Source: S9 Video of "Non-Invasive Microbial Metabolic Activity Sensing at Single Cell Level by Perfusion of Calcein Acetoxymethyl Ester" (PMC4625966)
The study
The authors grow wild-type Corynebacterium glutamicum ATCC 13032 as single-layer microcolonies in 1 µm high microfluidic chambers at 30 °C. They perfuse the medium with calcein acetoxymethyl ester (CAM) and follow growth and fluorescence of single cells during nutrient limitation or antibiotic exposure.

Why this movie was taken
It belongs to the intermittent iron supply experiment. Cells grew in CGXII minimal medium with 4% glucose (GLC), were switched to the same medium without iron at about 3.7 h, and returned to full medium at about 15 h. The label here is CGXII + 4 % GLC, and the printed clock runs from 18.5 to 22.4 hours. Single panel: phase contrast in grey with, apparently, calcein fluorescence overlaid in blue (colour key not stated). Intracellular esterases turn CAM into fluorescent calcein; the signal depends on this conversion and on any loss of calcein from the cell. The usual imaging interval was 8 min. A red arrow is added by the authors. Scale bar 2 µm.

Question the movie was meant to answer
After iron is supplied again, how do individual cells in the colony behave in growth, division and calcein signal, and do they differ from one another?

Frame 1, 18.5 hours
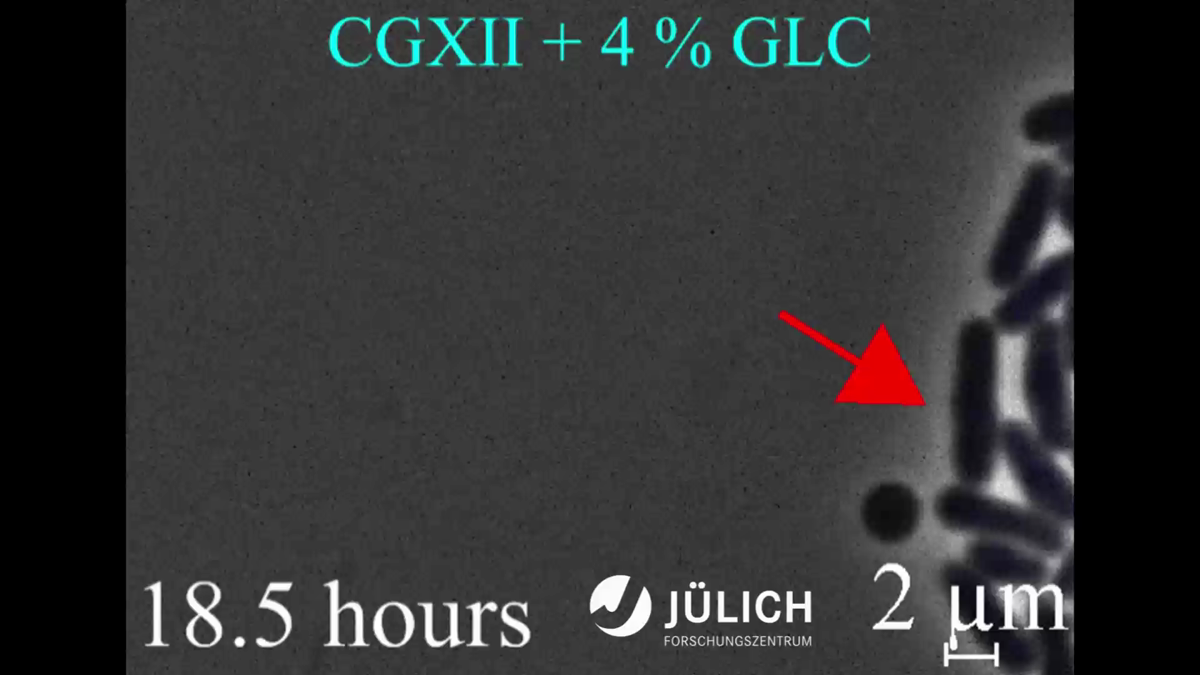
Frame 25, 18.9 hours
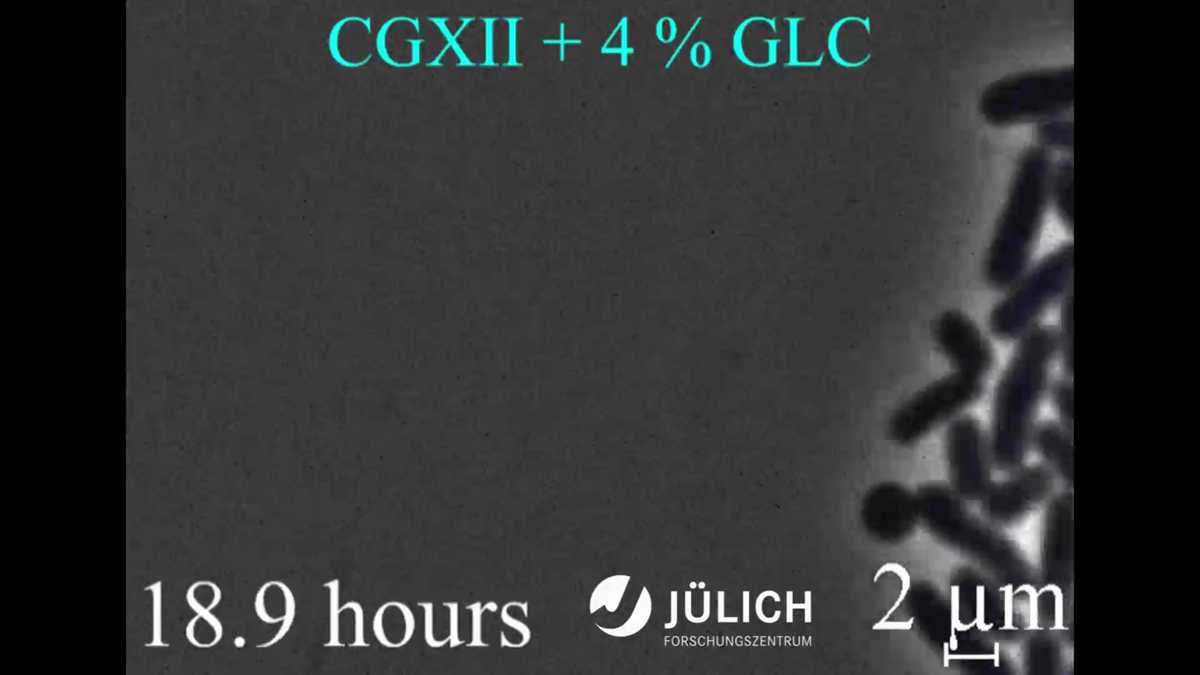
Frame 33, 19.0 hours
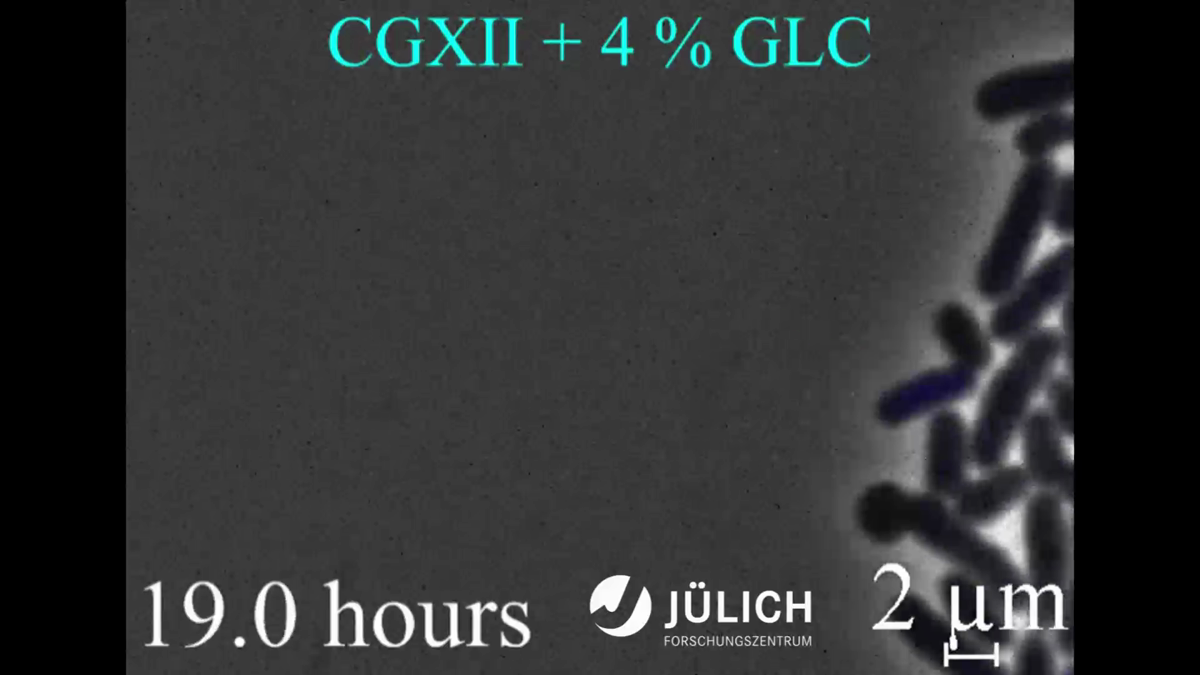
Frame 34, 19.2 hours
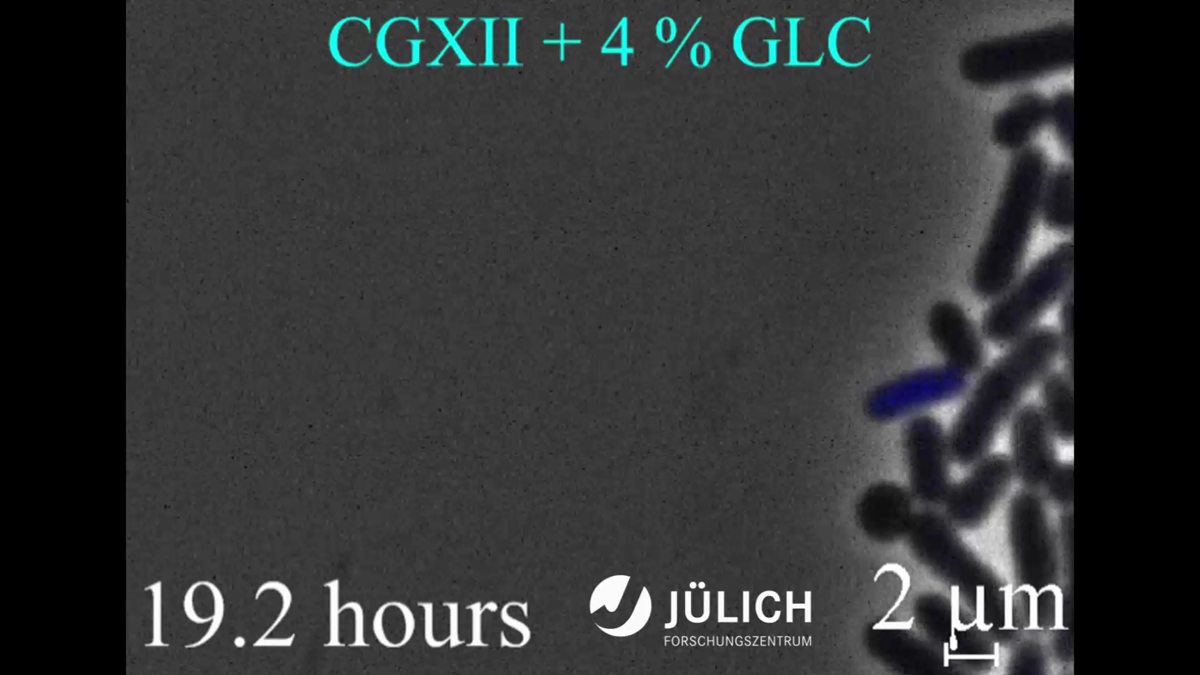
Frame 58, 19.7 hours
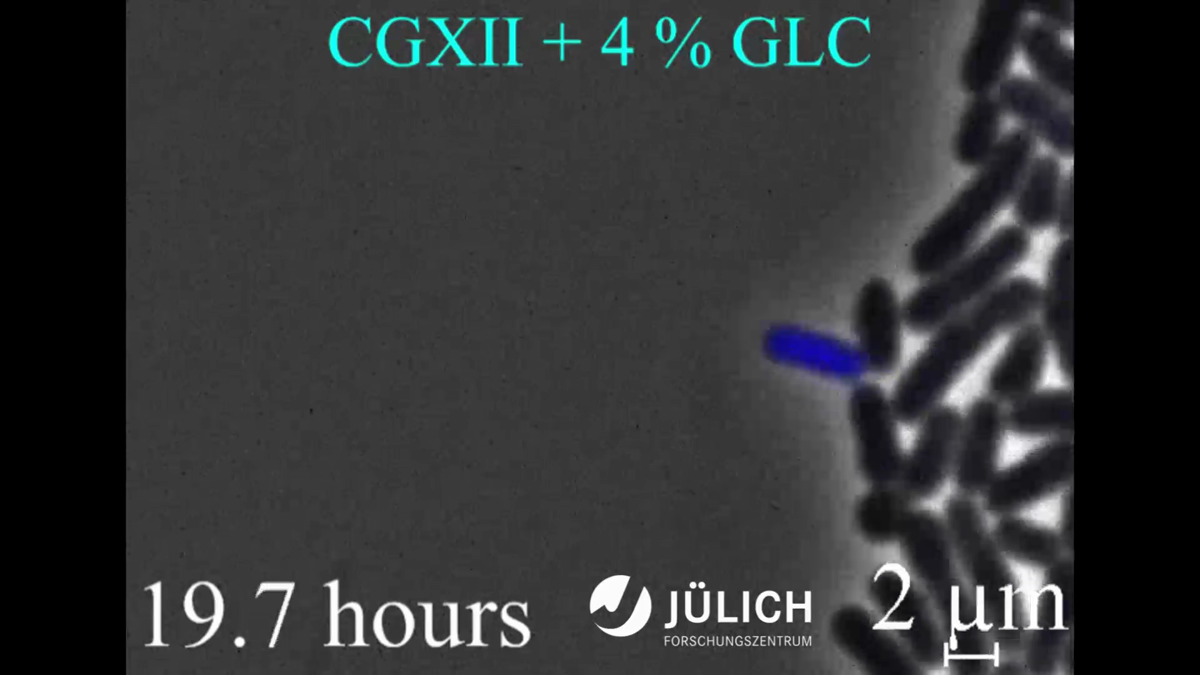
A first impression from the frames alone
One sister empties of calcein at the V-snap, stays dark about 0.3-0.4 h, then abruptly overfills. Seen: the weak tint of the arrowed cell almost vanishes when it snaps by 18.6 h, and the longer daughter is the emptier one. Between 18.9 and 19.0 h, about one imaging interval, that same daughter becomes the brightest rim cell, while its sister, touching at the new pole, stays dark. Gradual metabolic decline would predict a slow monotonic rise, not loss, a lag and then a switch. The sisters share medium and illumination, so the cause lies within the cell. Inference: one possible sequence is envelope tearing at separation (dye lost), resealing, then a cell too short of energy to export calcein or more permeable to CAM. Collapse of membrane potential at about 19.0 h is another possibility. A tinted neighbour that apparently snaps at 18.8-18.9 h leaves at least one tinted daughter, so emptying is not a routine cost of division.

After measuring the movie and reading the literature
Daughter cell loses dye at division, then overfills
When one bacterium recovering from iron starvation snapped in two, both daughters suddenly held much less fluorescent dye, the longer one least; after about 20 minutes the longer one began to fill and stayed bright without growing, a sequence seen in only 1 of 25 snaps checked.

No movie here reports membrane integrity or energy, so the cause is untested, and the best available comparison partly counts against a special accident. What is seen is a rare sequence in one cell: 1 of 25 selected snaps in two colonies.

The sequence is real. In S9 the tint lies near the display floor, but S7 shows the same colony on a more sensitive scale. The mother is evenly blue at 18.5 h; one exposure later, as it snaps into a V, the pair reads 48 instead of 104 while the colony median falls 4%. The longer half goes from 108 to 40, the shorter from 105 to 74. Both sisters lose dye, unequally.

The longer daughter stays dark for about three exposures, then starts to fill within one 8-min interval. Onset is sharp; filling lasts until about 20.2 h, followed by a fall and a second rise. It does not grow. Its sister stays dim like the growing colony.

How unusual is this? In a snap-specific test the arrowed pair drops to 0.43, the lowest of 25. Yet the other 24 have a median of about 0.87, against 0.97-0.98 for all straight-cell links, and one reaches 0.62. Some dimming at a snap is therefore common, also in the single pre-starvation snap caught (0.73). An S6 pair that looks dimmer after its snap refilled slowly and divided. None of the others is followed by an overfull cell in the colony views. The link between emptying and the later bright state rests on one cell.

The paper knows half of it. It names S9's cell non-growing but active and plots it in Fig 8B from birth, at the level of lysed cells, then rising to about 222 AU. That trace supports the kink. The paper also notes that smaller daughters have lower fluorescence. It does not describe the large loss at this snap, the inequality of the sisters or the lag; Fig 7C gives only colony means.

My reading, at about 40%, is a severe envelope breach at separation, then resealing with failed export or excess CAM entry; snapping here is a mechanical break lasting about 10 ms. A chance meeting of ordinary dimming with a known dormant phenotype, or an efflux burst followed by energy collapse, remain open. The nearest other paper opened describes cells with one dead and one tolerant pole, not emptying and refilling.

Verdict: observation confirmed with corrections; mechanism unproven, n = 1. Decisive test: fast imaging of many snaps with integrity and potential dyes, with never-starved controls.

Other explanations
(1) Dimming at a snap is ordinary and graded, and the overfull, non-growing state is the phenotype the paper already names, linked here only by chance (about 30%). For: 24 other snaps have median ratio 0.87, several 0.62-0.79, including one before starvation (0.73), and none of them is followed by an overfull cell in S6 or S7; an S6 pair at about (625,400) looks dimmer after snapping at frames 791-797, its outer half then reads 49, 60, 70, 78, 85, 90 and it divides by about 833 (mother value not measurable). Against: 0.43 is outside the rest, and the overfull cell is that very daughter. 
(2) No breach: a burst of active efflux at birth, then energy collapse at about 19.0 h stopping export (about 20%). For: sharp onset without shape change; later fall and re-rise suggest changing export. Against: needs two switches, one exactly at the snap. 
(3) The paper's general rule that smaller daughters have lower mean fluorescence (about 5%): fits the modest drop of most snaps, not a 57% pair drop with the longer daughter lower. 
(4) Display floor, haze, focus, bleaching or splice (about 5%): S7's low range and the raw trace in Fig 8B both show floor and kink; neighbours in the same exposures are stable. Moving out of colony haze may contribute to the modest drops; the sphere reads only 6 in S7.

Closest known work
Nearest: PMC4625966 (source, opened): same cell; reports and plots the bright non-growing state from birth, and reduced fluorescence in daughters generally. Left as new: the size of the loss at this snap in both sisters, its inequality, and the dark lag before filling. 
PMC5007472 (opened by keyword): same group and species, calcein with PI; bright non-growing cells and segmented cells with one dead and one calcein-positive pole under antibiotics; no emptying and refilling at a V-snap in the passages read. 
PMC4999543 (opened by keyword): V-snap in C. glutamicum is mechanical, about 10 ms; no leakage in the passages read. 
PMC9897464: abstract opening only, not opened. 
Searches found no match; they cover titles and abstracts of open papers only.

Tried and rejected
Rejected: display thresholding as the cause of the step (S7 and Fig 8B); 'only one sister empties' (both drop); 'abrupt overfilling' (filling takes about 1.1 h). 
Against my reading: my first statement that other snaps show no drop (11 snap-like links at 0.86-1.09) did not hold in the better snap-specific test: median 0.87, down to 0.62. S6 in the first test had one link at 0.77. The S7 right-rim pair (frame 821, 82 to daughters 49 and 72) also shows an unequal drop and no overfill. The only never-starved snap caught gave 0.73, so iron starvation is not shown to be needed; S6 gave none and n = 1 is no control. 
Limits: a few of the 25 selected snaps are in crowded areas and may be bends or contacts with a neighbour; ratios are display values, with saturation of bright cells; many divisions are missed; the S6 mother could not be segmented, so its pre-snap value is not claimed; the daughters of all 24 other snaps were not tracked one by one, absence of overfilling rests on colony views.

